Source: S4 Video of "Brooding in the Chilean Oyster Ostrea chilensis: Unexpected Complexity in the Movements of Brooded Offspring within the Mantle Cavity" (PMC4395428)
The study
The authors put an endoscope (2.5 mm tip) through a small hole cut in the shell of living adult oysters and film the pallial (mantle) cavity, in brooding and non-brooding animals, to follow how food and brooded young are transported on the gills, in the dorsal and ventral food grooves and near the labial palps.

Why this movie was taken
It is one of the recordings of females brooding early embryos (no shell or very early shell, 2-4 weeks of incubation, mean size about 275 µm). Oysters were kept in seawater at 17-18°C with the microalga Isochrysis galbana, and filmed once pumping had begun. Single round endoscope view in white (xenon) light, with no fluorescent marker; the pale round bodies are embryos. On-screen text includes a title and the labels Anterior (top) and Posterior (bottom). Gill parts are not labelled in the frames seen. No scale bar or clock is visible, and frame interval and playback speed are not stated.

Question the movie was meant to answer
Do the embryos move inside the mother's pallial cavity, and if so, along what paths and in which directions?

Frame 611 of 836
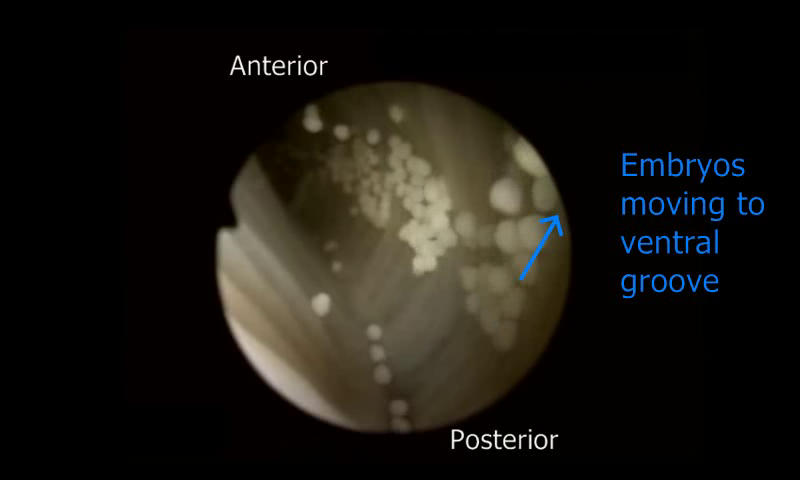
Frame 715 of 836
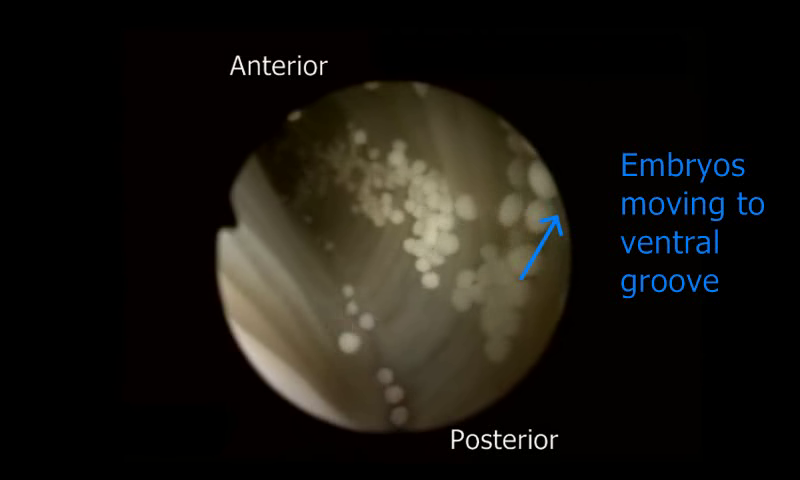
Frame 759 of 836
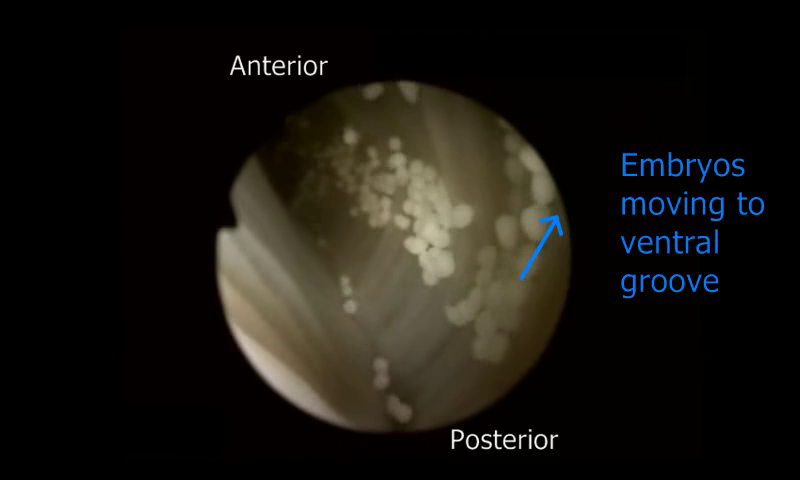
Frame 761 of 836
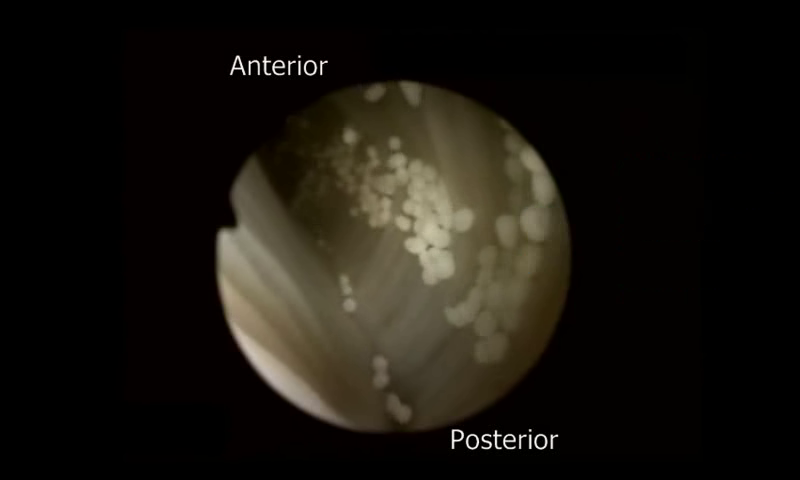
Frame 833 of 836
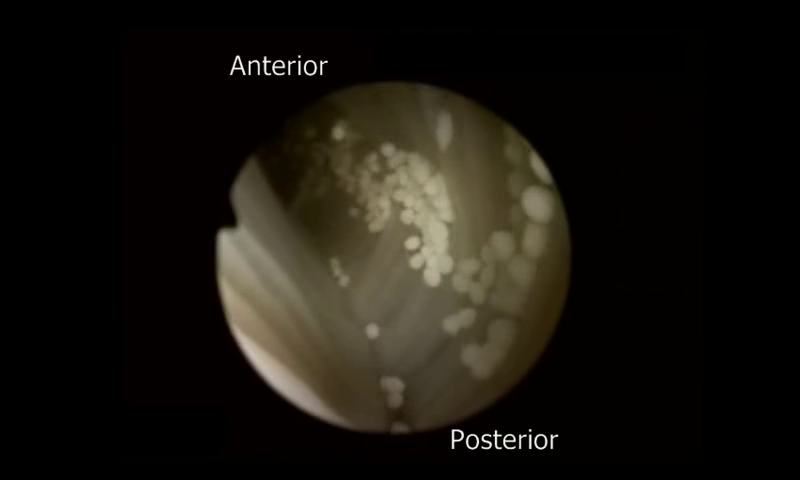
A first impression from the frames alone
Outer marginal embryos reverse and creep anteriorly, along the labelled ventral-groove direction, while their inner neighbour goes posteriorly. Seen: the outer large embryo stays nearly in place from about 737 to 761. By 833 it has shifted anteriorly by roughly half of its own diameter, and the embryo in front of it and the one entering ahead also shift anteriorly. The large embryo beside it on the groove-facing side moves posteriorly over the same frames, so two neighbours slide past each other. The gill folds and field edge stay fixed, so endoscope drift is unlikely. The notes record only posterior movement for the large marginal embryos and say the ventral route is not shown; this late reversal qualifies that. Established: oyster gill surfaces carry tracts running in different directions. Inference: the outer lane may be the start of ventral-groove transport, and embryos may switch direction on touching a surface tract after arriving in the near water. Arrival in the ventral groove is still not in view.

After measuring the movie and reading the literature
Oyster embryos pass each other on mother's gill
Near the end of the film one brooded oyster embryo creeps up the mother's gill while its neighbour moves the other way, which fits the up-the-gill, fall-back loop the authors already describe, plot and label on screen.

In Ostrea chilensis the young develop loose among the mother's gills. The source paper describes a loop: embryos ride up a gill lamella toward the ventral food groove, most lose their hold and fall toward the dorsal groove, and many are swept onto the lamella again (Fig 9; Fig 10). The question was whether a late event, an outer embryo creeping anteriorly past an inner one going posteriorly, adds to this.

The event is real: one pair, in one recording. From frame 761 to 833 the outer embryo moves 15.5 +/- 0.7 px anteriorly, about half its diameter, and the inner one 15.4 +/- 2.1 px posteriorly. The embryos ahead of and behind the outer one go with it. It is the same embryo throughout, and folds and field edge stay within 0.1 px by phase correlation. Flow seeds on bare folds slipped by up to 4.2 px, still far less than the movement.

It is not the first anterior run of this lane. Embryos arrive posteriorly at about 120-190, then the file ascends: 39 of 46 checked seed-windows over 201-561 move anteriorly and 1 posteriorly. The lane then stalls or partly goes back at 561-641, takes new arrivals and dips slightly to about 760, and resumes, 12 of 12 checked seed-windows. The authors' arrow 'Embryos moving to ventral groove' lies on this lane at 611-759 and points the same way.

The inference that this lane leads toward the ventral groove, and that embryos change direction on meeting the gill, is the published account. Contact, cilia and arrival in the groove cannot be seen here and remain untested, as does any speed, since the clip has no clock.

Elsewhere the support is limited. S2 is the same recording (r = 0.996). In S7, 4 of 4 chosen seeds move along the filaments away from the dorsal groove. In S3, linked tracks run both toward and away from the ventral edge, which is compatible with both legs of the loop but is not a clean repeat. No independent animal was tested for the same pass.

An apparent anti-correlation of the two embryos' velocities (r = -0.62) did not survive a circular-shift test, 4 of 17 shifts being as extreme, so no coupling is claimed. Crowding or pumping changes may set the pauses, untested. Verdict: confirmed observation, already explained in the source paper, low interest.

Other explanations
1. Endoscope or gill drift: rejected, <1%. Folds fixed to 0.1 px by phase correlation and the two neighbours go opposite ways.
2. Replacement of the embryo: rejected, about 1%.
3. Local rearrangement alone, the inner embryo leaving its slot and the file shifting: about 12%. For: the two moves overlap in time. But their velocity correlation, r = -0.62, is not distinguishable from chance: 4 of 17 circular shifts are as negative or more, so it is not used as evidence. Against: the file ascends for hundreds of frames with other neighbours.
4. Changes in pumping or muscular gill movement setting the pauses: about 15% as a contribution, untested. Visible folds do not move.
5. First reversal of a lane that only went posteriorly: rejected, <3% (39 of 46 earlier seed-windows anterior).

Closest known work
PMC4395428, the source paper (opened, main text read): same movie, path, direction and explanation. Left over: this one pair and the lane's pauses, which it does not discuss. Its reference 16, cited for veliger circulation, was not opened. Five searches returned no other paper on embryo transport on oyster gills, judged from titles and openings; no other paper was opened.

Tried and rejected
Outer-inner anti-correlation, r = -0.62: 4 of 17 circular shifts as negative or more, dropped. The template tracker run backward locked onto the overlaid arrow and was discarded for 691-757. Dense optical flow returned nothing. Long flow tracks on folds slid along stripes. Tracks c1 and c2 lost their embryos and are not used. Windows 121-161 and 601-641 had only 1 and 2 seeds passing the forward-backward check and are too thin to count. Automatic linking in S3 gave tracks both toward the ventral edge (503-567, y 333 -> 266) and away from it (295-361, y 307 -> 348; 363-395, y 357 -> 396), with some blob-merging errors, so S3 is not counted as a clean repeat. Phase correlation of the mid-lamella patch wandered because embryos cross it.

